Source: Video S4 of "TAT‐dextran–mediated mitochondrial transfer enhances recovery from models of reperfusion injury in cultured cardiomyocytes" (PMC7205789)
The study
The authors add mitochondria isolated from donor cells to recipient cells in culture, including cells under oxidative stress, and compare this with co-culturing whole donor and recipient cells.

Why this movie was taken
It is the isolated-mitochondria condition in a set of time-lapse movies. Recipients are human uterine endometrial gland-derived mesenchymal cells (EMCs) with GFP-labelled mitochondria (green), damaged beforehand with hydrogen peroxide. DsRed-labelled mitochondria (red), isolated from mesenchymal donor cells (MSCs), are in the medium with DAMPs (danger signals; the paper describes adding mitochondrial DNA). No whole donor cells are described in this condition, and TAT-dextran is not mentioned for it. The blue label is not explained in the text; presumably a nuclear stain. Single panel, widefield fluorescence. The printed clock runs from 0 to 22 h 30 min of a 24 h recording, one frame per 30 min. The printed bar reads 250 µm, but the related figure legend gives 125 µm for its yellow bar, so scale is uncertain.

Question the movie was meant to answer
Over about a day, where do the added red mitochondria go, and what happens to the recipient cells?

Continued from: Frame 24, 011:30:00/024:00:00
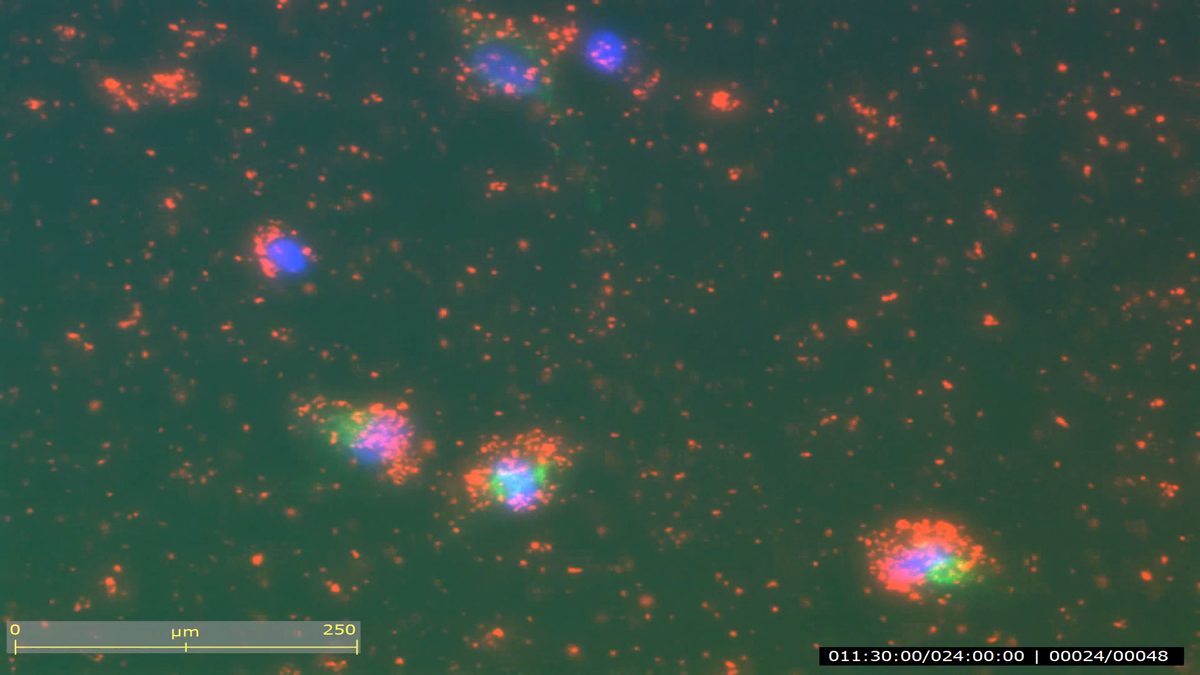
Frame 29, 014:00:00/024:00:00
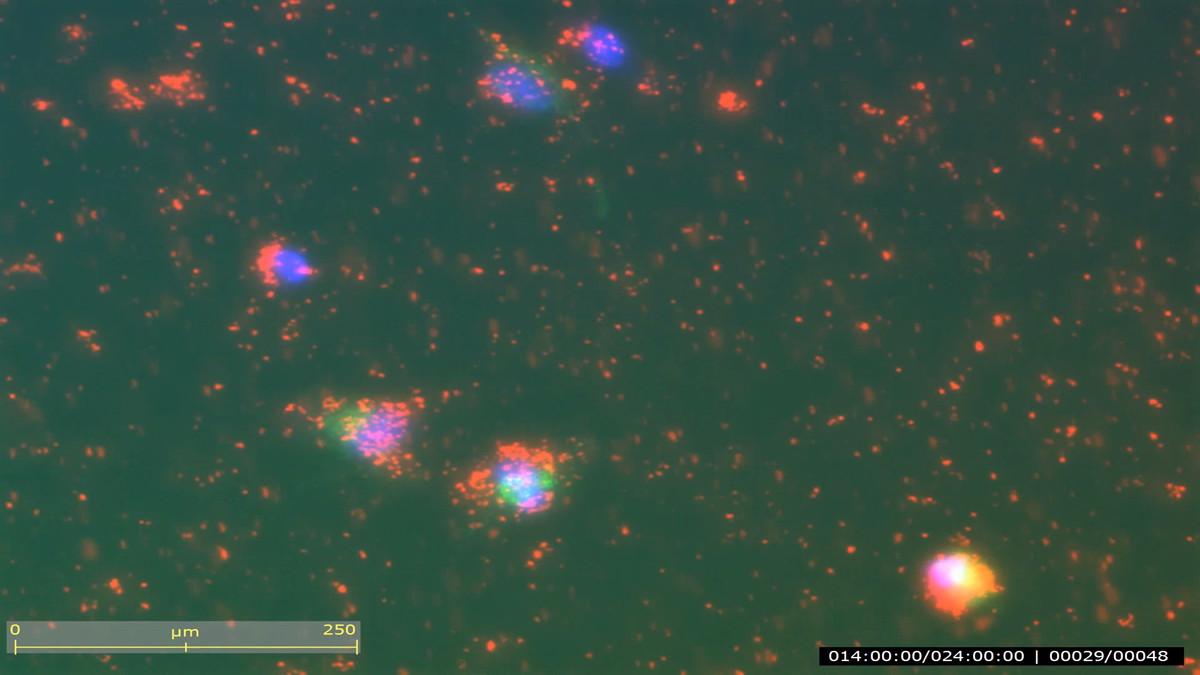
The lower-right recipient suddenly rounds up with its donor load. Its DsRed rim starts packing inward by 13:30, then within the next half hour the cell collapses from about 45 to 27 µm across (125 µm scale) and few puncta stay behind, supporting firm attachment or uptake. Cortical actomyosin contraction with loss of adhesion probably drives this. The nuclear outline shrinks by about a quarter in that half hour, which fits apoptotic condensation after peroxide damage or entry into mitosis; no separated chromosomes or nuclear fragments distinguish them. Its brilliance adds nothing, because the nuclear signal was already saturated and a rounded, thicker cell stacks DsRed and GFP over it; the same stacking means the overlap is not evidence of fusion.

At the top, the GFP-labelled cell's nucleus moves about 7 µm, but past its neighbour rather than away from it: the two nuclei end slightly closer. The GFP-negative nucleus shifts about 3 µm toward the gap puncta, and a cluster of them now sits beside it. Ownership of that cluster is still unclear, and transfer remains unproven.

The lower-left and central cells largely keep their shapes and loads, so rounding is not a uniform response to collecting mitochondria.

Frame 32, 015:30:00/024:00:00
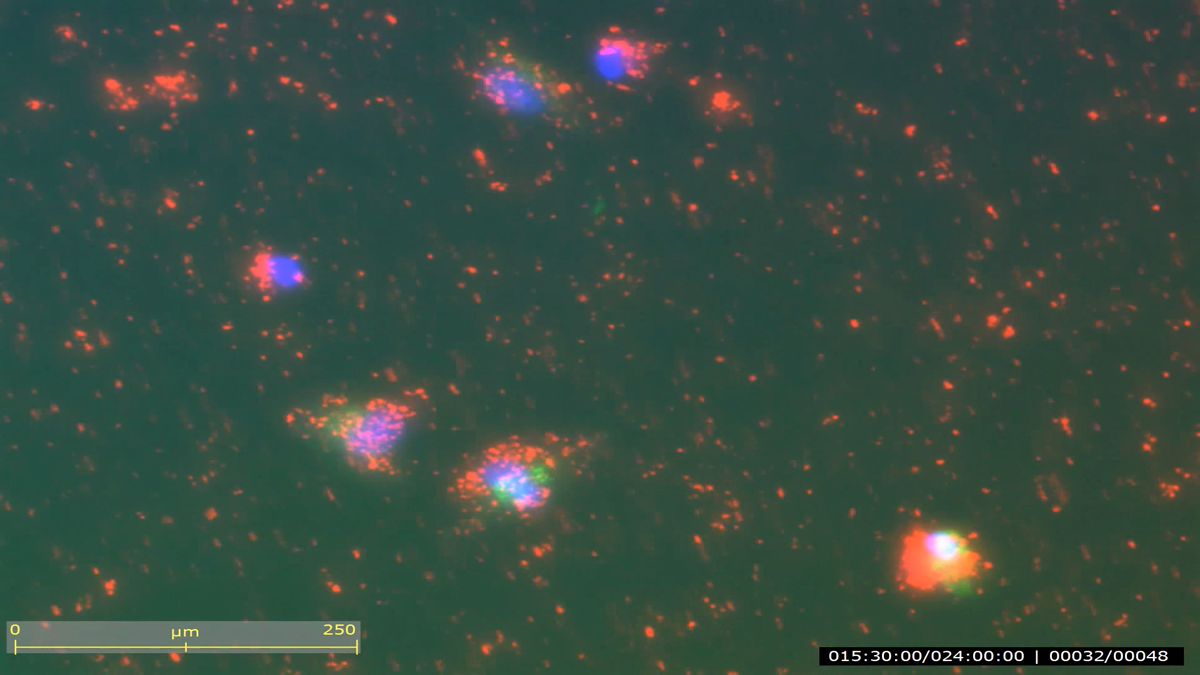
The rounded lower-right recipient stays contracted but reorganises internally, and its condition now looks more like injury than routine division. Its nuclear signal is briefly bar-like at 14:30, which alone could suggest a metaphase plate. It then becomes one compact mass at the cell's edge, and no separated chromosome sets or daughter cells appear. Donor mitochondria occupy the opposite side, and by 15:00 a GFP-positive lobe protrudes and persists. Chromatin condensation with blebbing would fit peroxide-induced death, but mitotic arrest remains possible. The cell also shifts about 10 µm (125 µm scale) with its load.

The upper GFP-negative cell contracts abruptly between 14:30 and 15:00. Its nucleus jumps about 10 µm away from its neighbour and shrinks by about a fifth, after holding its size until then. The DsRed clusters that lay on its two sides now form one dense pack against the nucleus. Sudden loss of adhesion with cortical contraction would explain this, so a lightly loaded cell can also collapse. Few puncta remain in the gap, suggesting most of the cluster there belonged to this cell.

The central cell extends a thin DsRed-bearing process, while the lower-left cell holds its shape, so these neighbours remain adherent.

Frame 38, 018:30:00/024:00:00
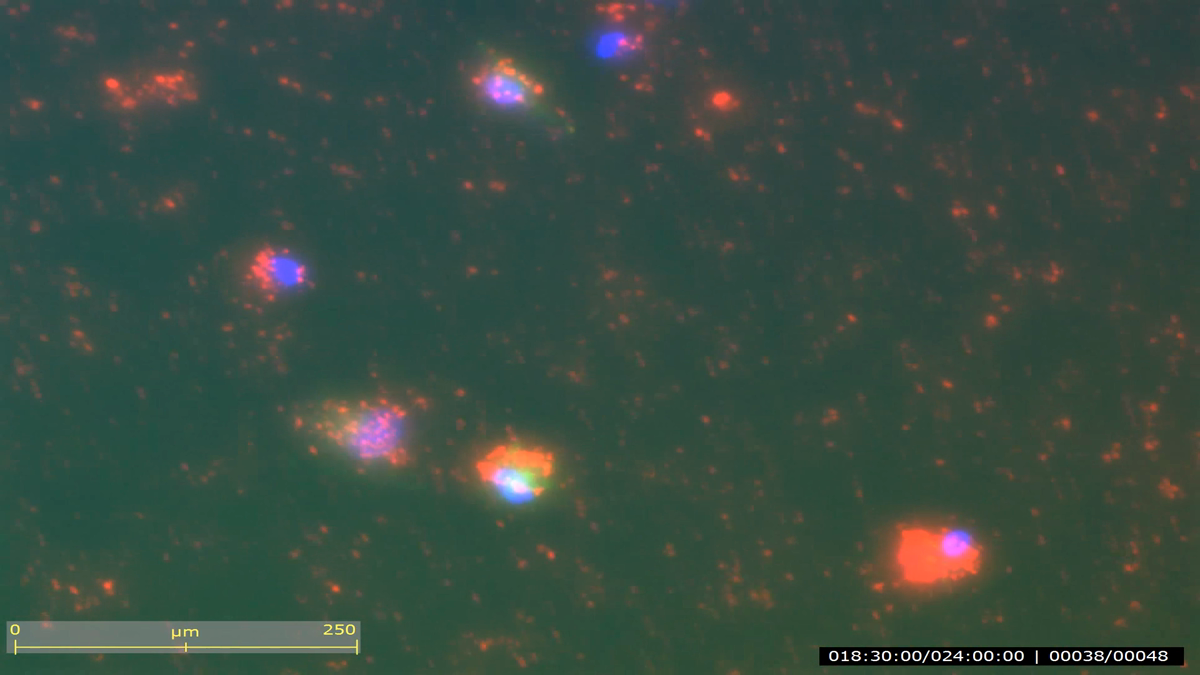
The central recipient now rounds up as the lower-right one did. It stays spread until 16:30, then within half an hour contracts from about 50 to 28 µm across (125 µm scale), carrying its donor load inward. Its nuclear signal becomes compact and shifts to one edge, with DsRed capping the opposite side. No separated chromosomes appear, so detachment and peroxide-induced death look likelier than division.

The lower-right cell abruptly loses its GFP signal between 17:30 and 18:00, leaving a small, smooth nucleus beside bright DsRed. Mitotic arrest is now less likely. Rupture could release the GFP, but mitochondrial as well as plasma membranes would have to open; acidification could instead quench it, since DsRed probably resists acid better. Because DsRed persists, the two labels probably occupied separate compartments, which argues against extensive fusion.

The upper GFP-labelled cell contracts too: between 17:00 and 17:30 its nucleus shrinks by over a quarter, and its GFP then brightens, although a process remains. The upper GFP-negative nucleus also keeps shrinking. The lower-left and left GFP-negative cells hold steady, so carrying donor mitochondria neither uniformly triggers collapse nor reliably prevents it. Dimmer loose puncta partly reflect focus, not necessarily uptake.

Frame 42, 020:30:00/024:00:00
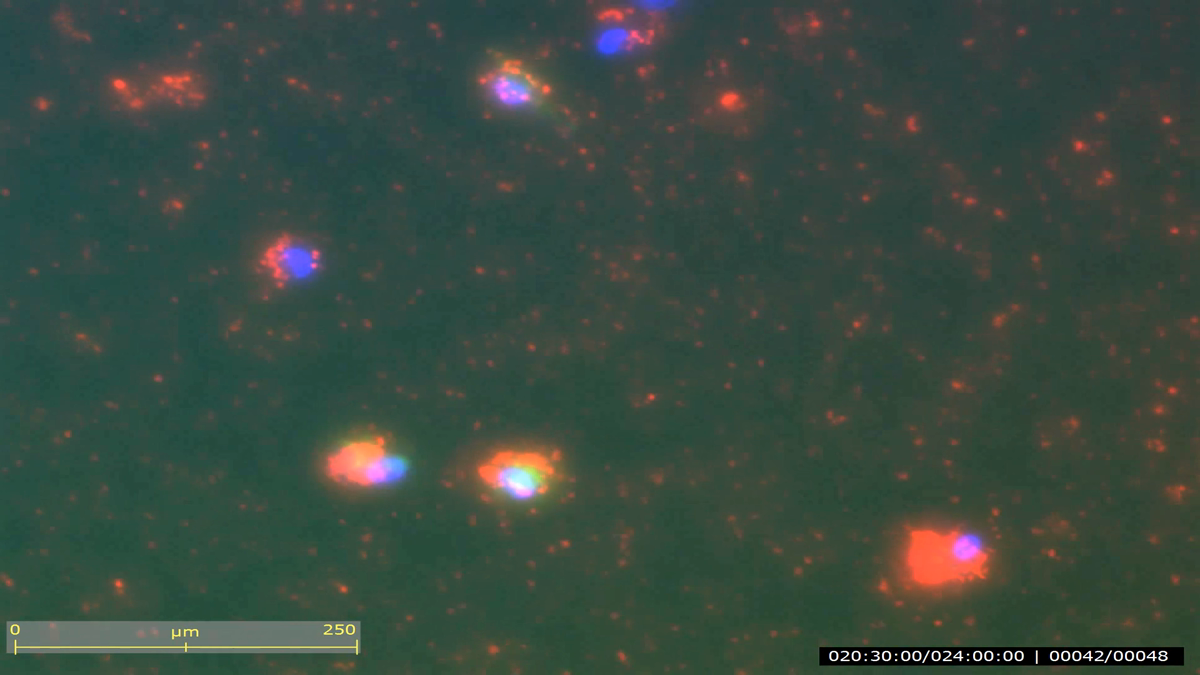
The lower-left recipient rounds up fully, the third GFP-labelled cell to do so, so the damaged population is failing one cell at a time rather than showing visible recovery. It first withdraws its left taper, then rounds between 19:00 and 19:30, shrinking from about 46 to 28 µm across (125 µm scale). Actomyosin contraction with loss of adhesion probably drives this, packing DsRed into one dense mass. The nuclear signal shifts to the opposite side and by 20:00 reaches a lobe overlapping GFP. No separated chromosome sets appear, so injury with blebbing looks likelier than division.

The central cell stays rounded about 3.5 hours after its collapse but keeps its GFP, so rounding and GFP loss are separate steps. The lower-right cell retains DsRed without regaining GFP.

The contracted upper GFP-labelled cell and the lightly loaded left GFP-negative cell change little, and a seventh nucleus edges into view beside the upper GFP-negative one. Heavy loading may accompany collapse but is not required: in the study's whole-donor co-culture movies, which lack this carpet of loose mitochondria, recipients also round up abruptly. Peroxide, DAMPs or light exposure could cause it. Donor mitochondria do not reliably protect these cells.

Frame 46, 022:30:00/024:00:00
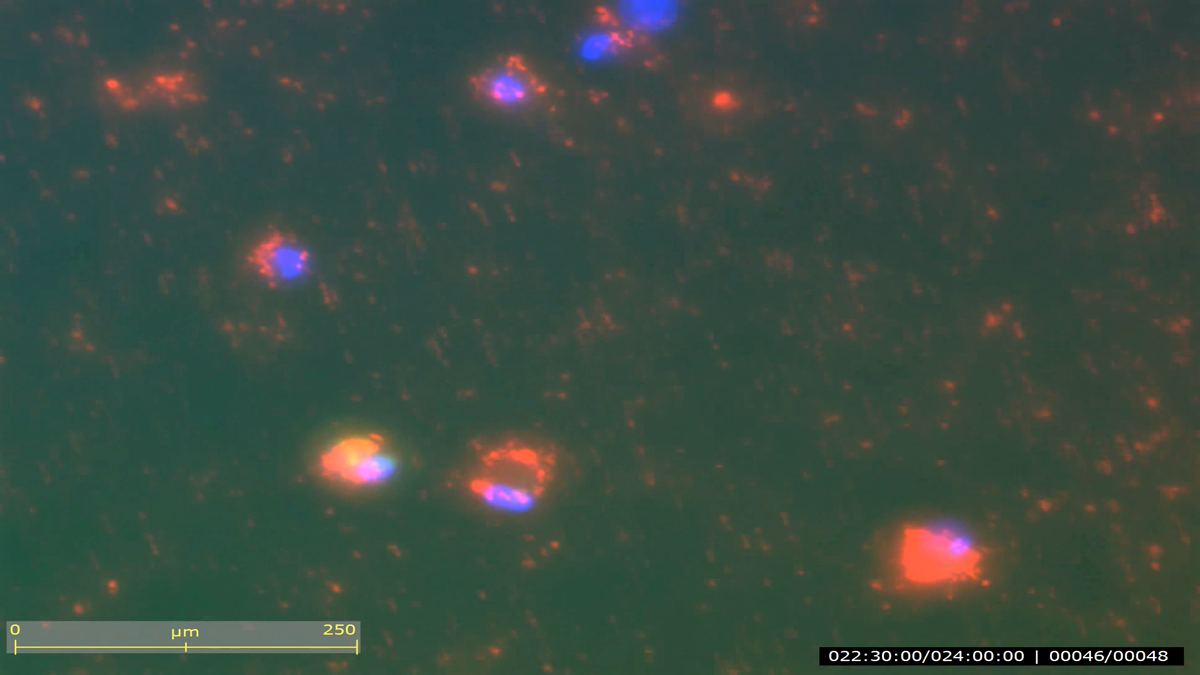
Two more damaged recipients lose their GFP, consistent with continuing death rather than rescue. The upper GFP-labelled cell goes first, by 21:00, about 3.5 hours after its nucleus compacted and without fully rounding. The central cell follows between 21:00 and 21:30, about 4.5 hours after it rounded, similar to the lower-right cell's delay of about four hours.

As the central cell's GFP vanishes, its packed DsRed opens into a ring around a nearly empty interior, its DsRed area grows by about half, and its nucleus flattens against one edge; then both hold. Swelling and membrane rupture, as in late or secondary necrosis, would explain this. Acid quenching alone would not explain the new shape. DsRed along the rim suggests a surface or cortical load, although swelling could push internal cargo outward. The lower-right nucleus shrinks further by 22:00 beside a faint nuclear-stain haze, perhaps leaking DNA.

The lower-left cell keeps its GFP three hours after rounding. The GFP-negative cells stay in place, but their nuclei are now only about half to 60% of their earlier area, so they are probably injured too. The seventh nucleus moves farther into view beside the upper one, with DsRed between them. Parallel streaking of loose puncta probably reflects drift during imaging, not transport.

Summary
Peroxide-damaged endometrial mesenchymal cells gathered isolated donor mitochondria without whole donor cells. Within 30 min, DsRed puncta clustered around migrating cells, and by 2 h dense bands lined their margins. The visible load levelled off by about 5 h in the lower-left cell and 8 h in the lower-right cell, but kept rising in the upper GFP-labelled and left cells until about 11–14 h. From 3.5 to 13 h, loads moved inward and followed the cells' changing shapes, while many puncta on bare substrate stayed put. Contact capture followed by actomyosin-driven retraction probably explains most of this, and endosome transport may contribute. The inward movement could reverse, as in the upper GFP-labelled cell at 5 h.

The recipients then failed one by one. The lower-right cell rounded at 13:30–14:00, the upper GFP-negative cell contracted at 14:30–15:00, the central cell rounded at 16:30–17:00, the upper GFP-labelled cell compacted at 17:00–17:30 and the lower-left cell rounded at 19:00–19:30. GFP disappeared from the lower-right cell by 18:00, the upper cell by 21:00 and the central cell by 21:30, while their DsRed persisted. The left GFP-negative nucleus shrank gradually to about half its area.

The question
The movie answers partly. Donor mitochondria clearly accumulate on or in recipients: they are dispersed at 0 h, clustered at cells by 4:30, and packed into the rounded lower-right cell at 15:30. Load carried during migration (6:30) and retained through rounding shows firm binding or uptake, but widefield imaging cannot separate the two. In earlier work such cells engulfed isolated mitochondria within 1–2 h and gathered them near the nucleus (PMC4190914), which fits this timing. DsRed and GFP occupied largely separate zones before rounding, so fusion is not shown.

The recipients did not visibly recover. By 22:30, three of four GFP-labelled cells had lost GFP and the fourth was rounded. In the study's whole-donor movies, recipients also collapse abruptly without such loads, so a heavy load is not required for collapse. Without matched cells lacking donor mitochondria, DAMPs or peroxide, the movie cannot say whether the donor mitochondria helped, harmed or did nothing.

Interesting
1. Collapse and GFP loss are separate steps. Three cells lost GFP about 3.5–4.5 h after rounding or nuclear compaction, each within one half-hour interval. This could mark delayed rupture of plasma and mitochondrial membranes. The delay is not universal: a recipient in one whole-donor movie kept some GFP six hours after collapsing. The timing is clear, the cause moderately uncertain. Test with annexin V, a membrane-impermeant DNA dye and a pH-insensitive mitochondrial label.

2. Load predicts collapse poorly. The most heavily loaded cell collapsed first, but the lightly loaded upper GFP-negative cell came second and the heavily loaded lower-left cell last. Overloading could still harm cells, or damaged cells could bind more debris. Confidence is low, with six cells followed throughout. Test by titrating donor mitochondria with and without peroxide, DAMPs or illumination, and compare inert beads.

3. The central cell's DsRed opened into a ring around an empty interior as GFP vanished. Much of its load may have been surface-bound or cortical, although swelling could push internal cargo outward. Confidence is moderate to low. Test with confocal sections, an extracellular quencher or trypsin wash, and lysosome markers.

